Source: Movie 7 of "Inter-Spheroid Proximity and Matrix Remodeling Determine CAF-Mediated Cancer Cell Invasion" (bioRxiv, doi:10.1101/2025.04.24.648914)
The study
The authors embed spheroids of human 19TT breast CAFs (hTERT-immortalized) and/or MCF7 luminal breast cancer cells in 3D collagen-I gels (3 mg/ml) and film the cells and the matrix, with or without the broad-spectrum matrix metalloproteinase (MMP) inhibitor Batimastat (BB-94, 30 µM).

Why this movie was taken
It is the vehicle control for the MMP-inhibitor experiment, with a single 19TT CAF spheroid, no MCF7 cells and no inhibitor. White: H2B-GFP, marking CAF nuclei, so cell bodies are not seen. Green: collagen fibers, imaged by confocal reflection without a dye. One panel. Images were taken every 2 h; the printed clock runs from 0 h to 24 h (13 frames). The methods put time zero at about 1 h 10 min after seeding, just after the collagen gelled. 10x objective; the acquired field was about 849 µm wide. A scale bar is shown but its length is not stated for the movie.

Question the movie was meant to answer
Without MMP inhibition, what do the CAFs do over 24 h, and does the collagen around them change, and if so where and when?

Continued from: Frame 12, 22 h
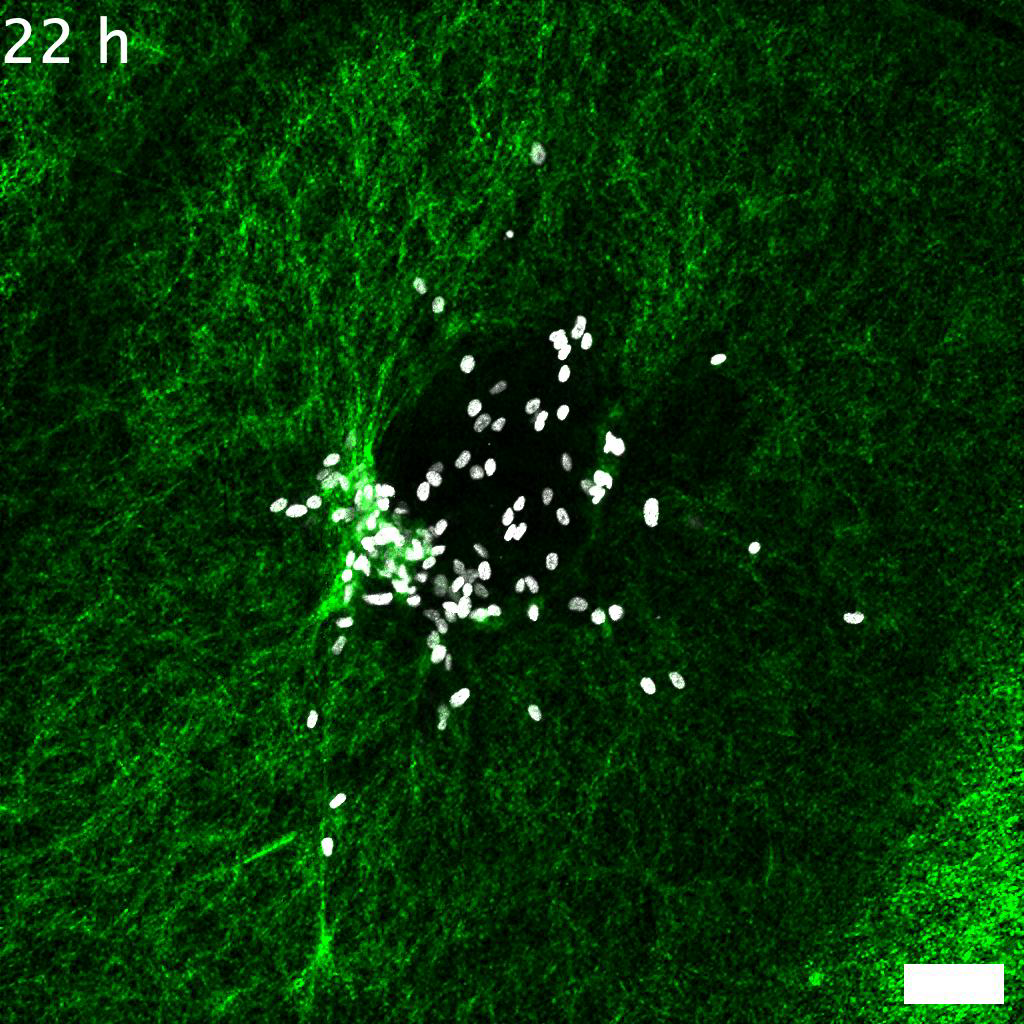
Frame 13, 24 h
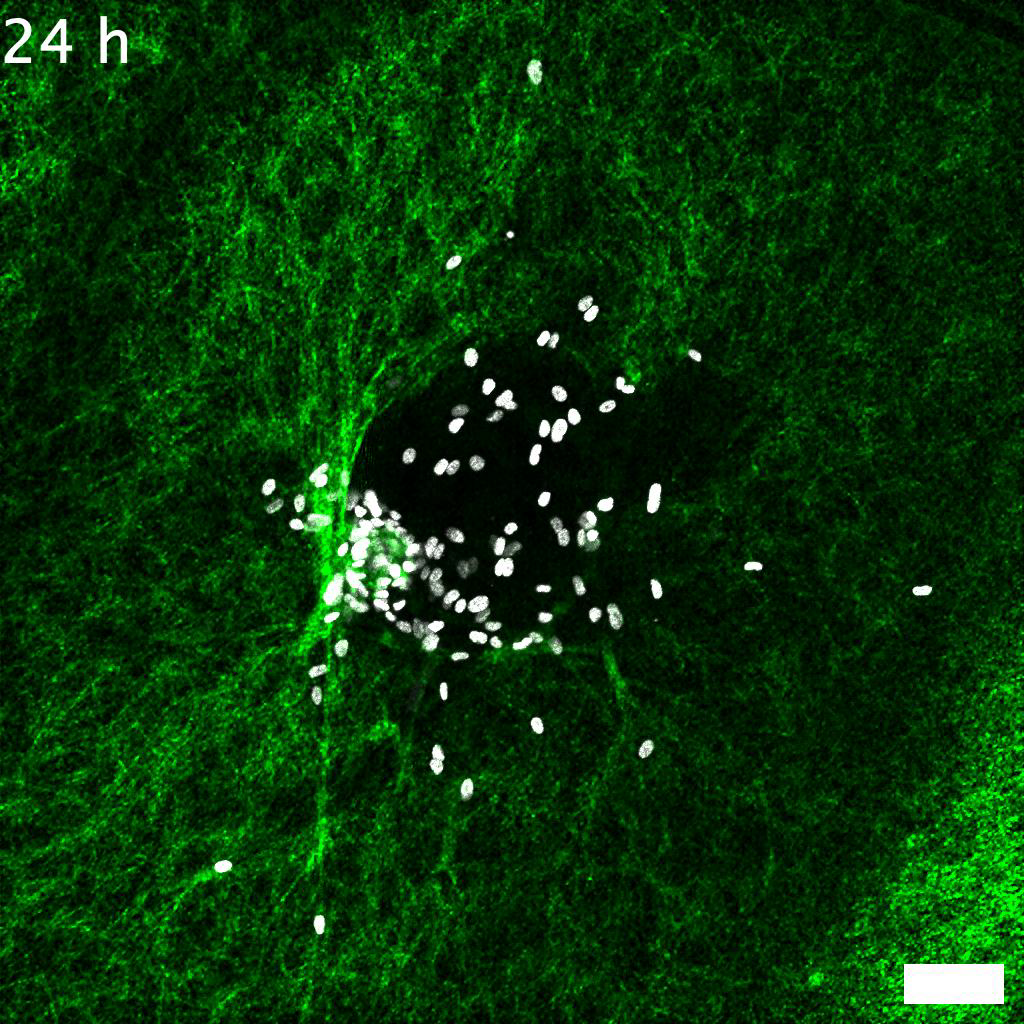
The CAFs end the day with a cavity roughly 210–250 µm across, about twice the starting spheroid's diameter, so departing cells alone cannot explain it. On the knot side, fibers now sweep from the band around the cavity's rim, and collagen just outside it is about twice as dense as at 0 h, as expected of traction and displacement. Collagen at the opposite edge has faded again, and the upper and opposite edges are no denser than at 0 h, leaving MMP clearance likely there; only an inhibitor comparison can separate the two.

The knot has tightened against the inner face of a smoother, denser band, which supports re-gripping.

CAFs also open new routes: strands now line the cavity's lower edge and extend radially toward emigrated nuclei. Isolated cells travel about 60–70 µm outward in 2 h.

The former pair has apparently separated. One nucleus is near the earlier fiber convergence, supporting an unseen protrusion there. The other lies just beyond where the free-ending dense segment had been, with a bright strand ahead of it. Its identity is uncertain: if these are the same two cells, one of them covered about 90–110 µm in 2 h, faster than any other tracked here, so a different cell may have come into focus. The dense segment itself has largely gone from its 22 h place, so that bundling was short-lived.

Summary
Breast CAFs leave a compact spheroid while pulling the collagen around them into load-bearing tracks and emptying the matrix beside them. Fibers converging at one pole at 0 h become a dense bundle by 2–4 h, while the gel all around drifts inward by about 1–2 µm per 2 h and individual cells first invade. By 8 h the spheroid loosens and a second strand forms. CAFs stream along it until it disappears between 12 and 14 h, probably cut or released. The first bundle's dense zone moves outward and is drawn into a long cable (16–18 h), which loosens into thinner strands at 20 h and is dense again at 22–24 h, as if cells repeatedly grip and release it. The main cell mass shifts toward this anchor, while a dark zone becomes a sharply edged cavity by 18 h and spans roughly 210–250 µm at 24 h. Integrin–actomyosin traction and MMP cleavage are the likely engines, but neither was labelled. The farthest nuclei end about 410 µm from the original spheroid center, on the side of the first bundle, and about 330–350 µm on other sides. Most distant collagen looks little changed.

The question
Without MMP inhibition, CAFs invade in all directions, singly and in files, and strongly remodel the collagen within about 200–300 µm, with a thin strand reaching farther beside the lead cells. Alignment and densification come first (2–8 h), around the early pole and then roughly opposite it. Loss of collagen signal follows, hinted at by 8 h, plausible at 12–16 h and unmistakable at 18–24 h; the dark area roughly doubles between 16 and 18 h. The movie answers clearly what the cells do and where and when collagen changes; 0, 8, 16, 18 and 24 h show it best. It answers only partly how. The cavity outgrows the starting spheroid, and its upper and far edges have no dense rim and little sideways fiber movement at 16–22 h, which favours degradation there. Late growth is largely on the knot side, where the collagen outside is about twice its starting density, so traction contributes. In the study's single-spheroid Batimastat movie, CAFs still invade and strands form by 8 h, but the ball stays intact, strands persist to 24 h, and only patchy dark areas appear, less than a third of this total. The untreated CAF movie, however, also keeps a compact core, with smaller dark pockets. One spheroid each therefore fits an MMP role without proving it, and full dispersal is not typical of every uninhibited spheroid.

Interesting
1. The densest cell group moves roughly 130–140 µm toward the bundle visible at 0–4 h. Early fiber alignment may break symmetry and set the later anchor. The shift is clear, its cause uncertain. Test: pre-align collagen on one side, or laser-cut the bundle early, across many spheroids.

2. Many nuclei persist inside the apparently collagen-free cavity from 18 h. These CAFs may cling to each other, to their own fibronectin, or to collagen that reflection misses because it is steeply oriented, a known limit of the method (PMC12117218). I am confident of their presence in the projection or plane shown, not of their support. Test: labelled collagen, membrane and fibronectin markers, and z-stacks.

3. The cavity's upper edge near its middle forms by about 16–18 h and then stays put to 24 h, and a small speck about 95 µm beyond it moves less than about 5 µm all day. Clearance there may stop once most cells have moved away, while the cavity keeps growing beside the knot. The static edge is clear; its cause is a guess, and the speck's depth is unknown. Test: embedded beads for displacement mapping, plus a cleaved-collagen probe, with and without Batimastat.

